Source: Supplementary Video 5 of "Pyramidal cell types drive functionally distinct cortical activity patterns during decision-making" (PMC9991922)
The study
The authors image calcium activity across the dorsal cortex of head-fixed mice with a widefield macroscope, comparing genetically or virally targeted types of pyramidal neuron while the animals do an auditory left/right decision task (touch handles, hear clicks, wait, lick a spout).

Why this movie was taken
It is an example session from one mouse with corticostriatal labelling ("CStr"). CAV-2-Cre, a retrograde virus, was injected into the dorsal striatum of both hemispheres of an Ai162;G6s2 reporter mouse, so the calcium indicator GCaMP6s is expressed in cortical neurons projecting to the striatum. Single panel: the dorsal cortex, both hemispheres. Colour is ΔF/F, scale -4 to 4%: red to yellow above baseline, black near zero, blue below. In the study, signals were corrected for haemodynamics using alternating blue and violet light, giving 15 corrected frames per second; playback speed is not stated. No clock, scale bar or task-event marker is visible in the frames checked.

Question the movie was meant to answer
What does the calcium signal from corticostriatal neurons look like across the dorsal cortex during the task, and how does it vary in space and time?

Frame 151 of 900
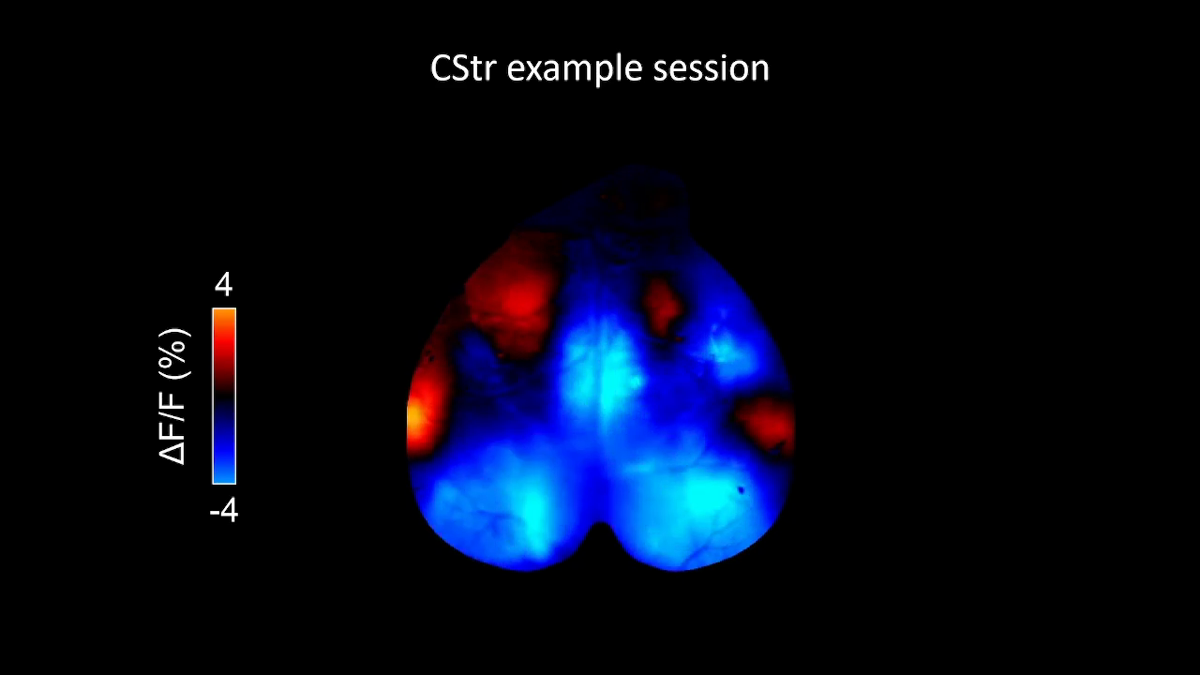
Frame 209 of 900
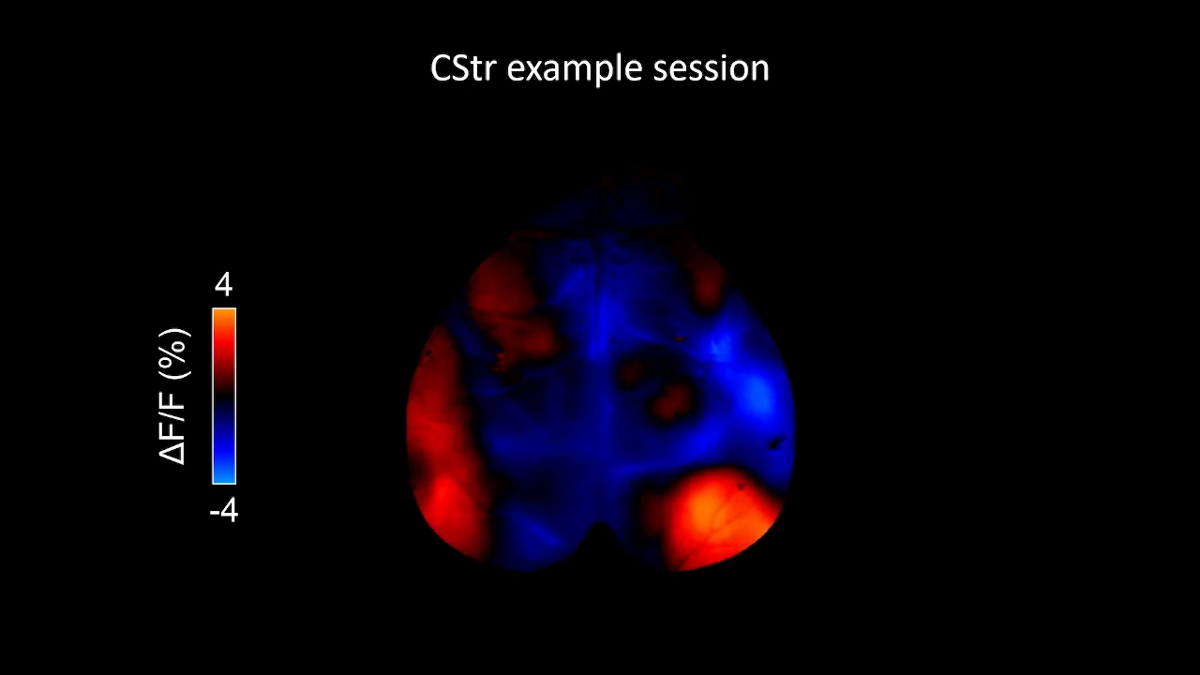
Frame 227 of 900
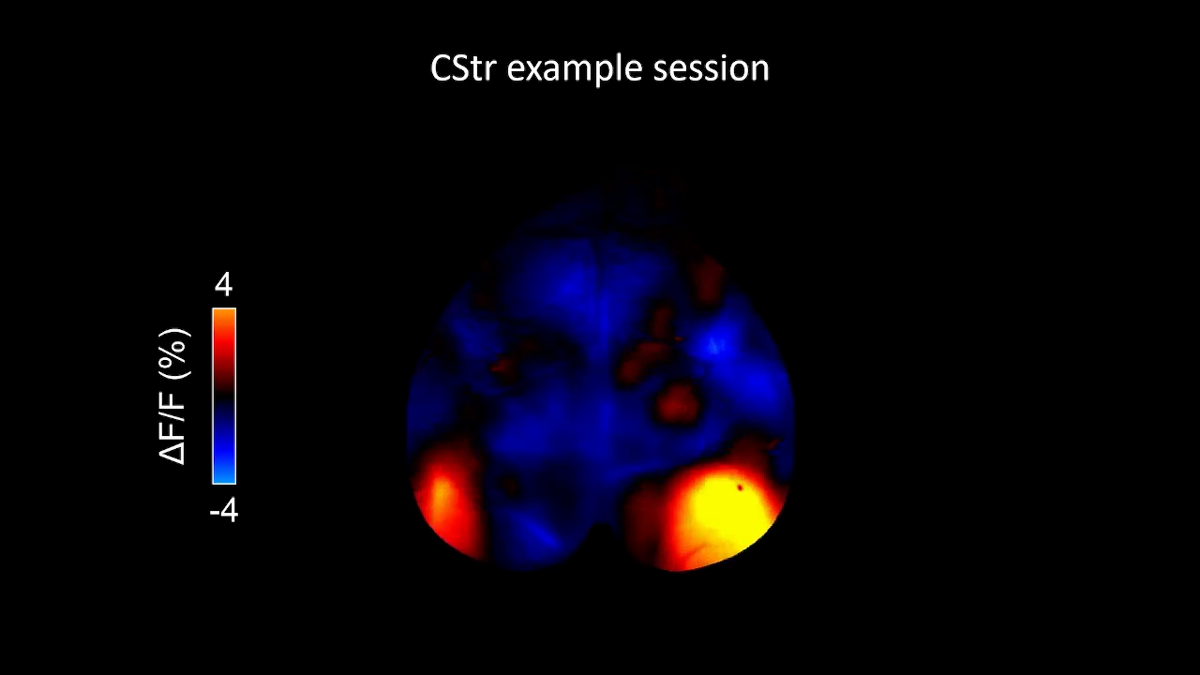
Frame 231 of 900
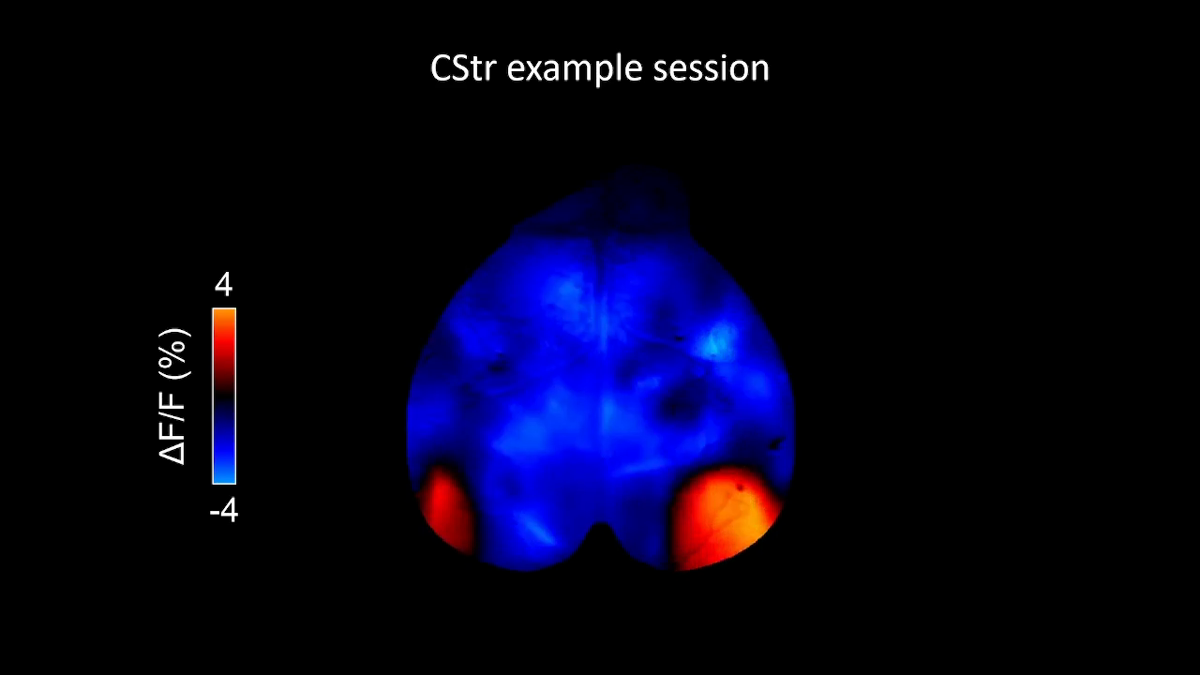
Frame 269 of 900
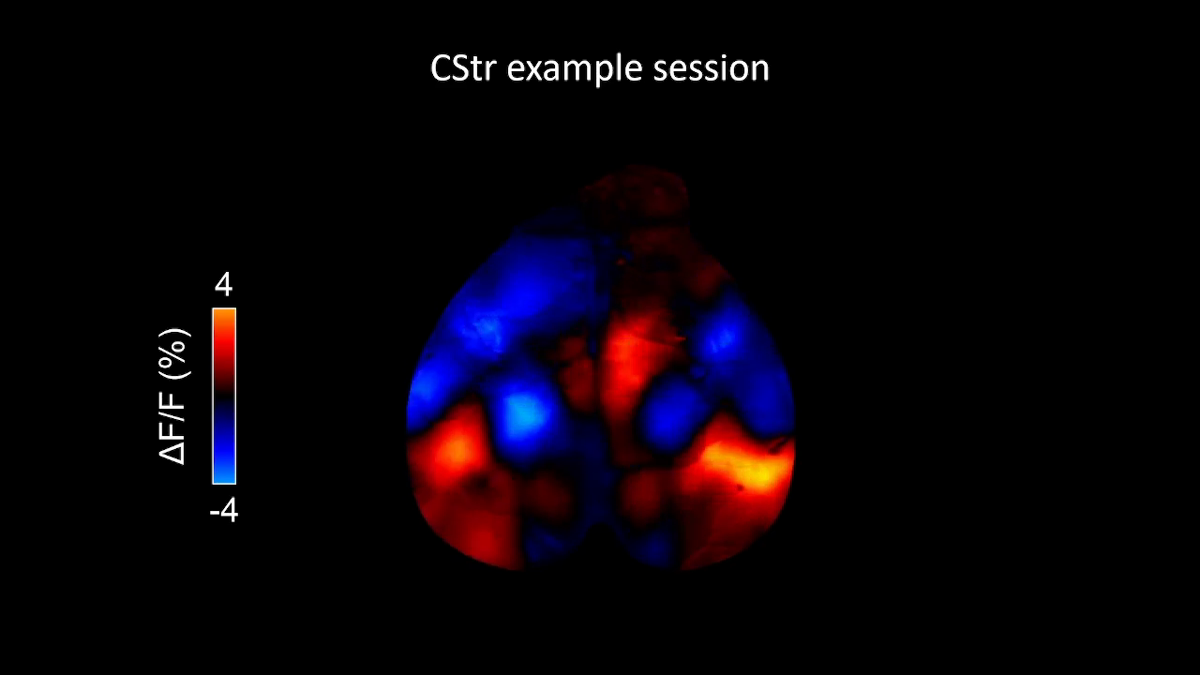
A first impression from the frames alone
Lateral activity goes from left-led to right-led in both longer segments. After each gap the left lateral population leads (151-209; 565-603). It later falls below baseline (308-334; 642-668), and a right lateral focus stands out in the later low (360-385; 796-822), when the left is weaker or confined to the edge. The right site is itself low or weak in between (209; 642-655). The order repeats, which a fixed difference in expression cannot produce. Auditory cortex responds mainly to contralateral sound, so lateralised clicks could start it. A late right-sided focus could be delay activity, sounds from the rig, or whisker and face movement. Two segments cannot separate these.

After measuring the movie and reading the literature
Outer cortex flips left-led to right-led, twice
In both long stretches (2 of 2) of one mouse's movie, the outer cortex is first more active on the left and then on the right, with the spots lying mostly over the whisker touch area rather than hearing cortex; two stretches are too few to show a rule, and the cause is untested.

The test that would decide the cause, comparison with whisker, face, paw and click records, cannot be run on this file. What follows separates what is seen from what is guessed.

Seen. Frames 79-141 and 491-561 are near-straight-line fades, leaving two long segments that I take to be trials. In 2 of 2, lateral cortex is first higher on the left by about 2-4% ΔF/F and later higher on the right by about 1-3%. The main reversal is 84-134 and 80-84 frames into the segments. It holds for 60 of 60 lateral placements, which overlap and use windows chosen afterwards. It is not perfectly clean: the difference dips to zero at 155-167, the far-lateral right lead is slight at 797-823, and the face-like region is opposite at 361-385. Posterior cortex does not share it.

The auditory reading is weak for the left phase. By-eye scaling puts the foci mostly over whisker cortex, anterior to the paper's auditory site, where the early difference is less than half as large. In the right phase the auditory site is nearly as lopsided, so hearing cortex is not excluded there. The asymmetry also reaches face-like and left frontal cortex.

Inferred, untested. The left lead is present from the first real frames of each segment, probably before any click. Unequal whisker, face or paw movement is the likeliest driver: the paper reports movement signals larger than stimulus responses and whisker-cortex signals possibly tied to subtle whisking, though these survived its movement correction. Head-fixed mice hold whiskers asymmetrically before turns.

Whether the order is a rule cannot be told. Lateral traces of the two segments correlate at 0.62-0.65, matched by 9-14% of circular shifts; the face-like region does better (0.79, none of the shifts), but is one of six regions. In other movies, 2 of 6 EMX pairs and the one PT pair reach 0.71-0.77. The left-then-right order is seen in 0 of 5 EMX and 0 of 2 PT segments, but in 2 of 2 IT segments at one placement and 1 of 2 at another. No second CStr mouse is available.

I did not find the reversal in the source figures that show the CStr widefield data; averaged left and right traces nearly overlap, but whisker cortex is not plotted by side. The nearest paper opened finds bilateral correlation falling away from the midline, so lateral mismatch is expected. Only the within-trial order is left as new, in two segments of one mouse. I rate it a real observation of an ordinary kind, with low interest.

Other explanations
1. Chance agreement of slow side-to-side fluctuations in two trials, about 30%. For: circular-shift p 0.09-0.14 laterally; EMX pairs reach r 0.71 and 0.73 (2 of 6 pairs; the others -0.22 to 0.23) and the single PT pair 0.77. Against: face-like region r 0.79, p 0.00, uncorrected; early-minus-late maps look alike in both segments.
2. Lateralised auditory response to clicks, 10%. For: the paper finds contralateral preference in auditory cortex; the auditory circle does change sign. Against: foci mostly anterior; left phase present from segment start; spread to face and frontal areas.
3. Choice or delay signal in whisker cortex, 7%. For: a check. Against: nothing decisive; choice and outcome of both trials are unknown, so untested.
4. Artefact, 3%. Unequal expression cannot by itself reverse a sign in time; midline does not matter; reversals lie outside the fades. Residual haemodynamics cannot be tested from this file.

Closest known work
Nearest opened: PMC6510533 (passages). Same: widefield imaging, mostly bilateral ongoing activity, with bilateral correlation decreasing with distance from the midline, so lateral left-right mismatch is the same kind. Differs: visual task, not CStr neurons, no left-then-right order. What is left as new: only the order within a trial, seen in 2 of 2 segments of one mouse.
PMC9991922 (source, opened in part): symmetric averages; no single-trial reversal found.
PMC9426778 (opened, passages): head-fixed mice hold whiskers asymmetrically, predicting turn direction; a possible movement source; passages show no cortical imaging.
PMC6592910 (abstract only): fixed left-right differences in mouse auditory cortex.
PMC11016285 (abstract only): uninstructed movements and decision performance.

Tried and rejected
Interpolation as source of the reversal: rejected, reversals lie in real data. Exact lateral region or midline: rejected, 60 of 60, not independent. Activity confined to auditory cortex: rejected for the left phase; open for the right phase. Proof of repetition: not reached laterally (p 0.09-0.14); the face-like region passes but is one of six. Property of all movies: rejected, EMX 0 of 5 and PT 0 of 2, but IT 2 of 2 at one placement and 1 of 2 at another. Upsampling: periodicity test inconclusive.

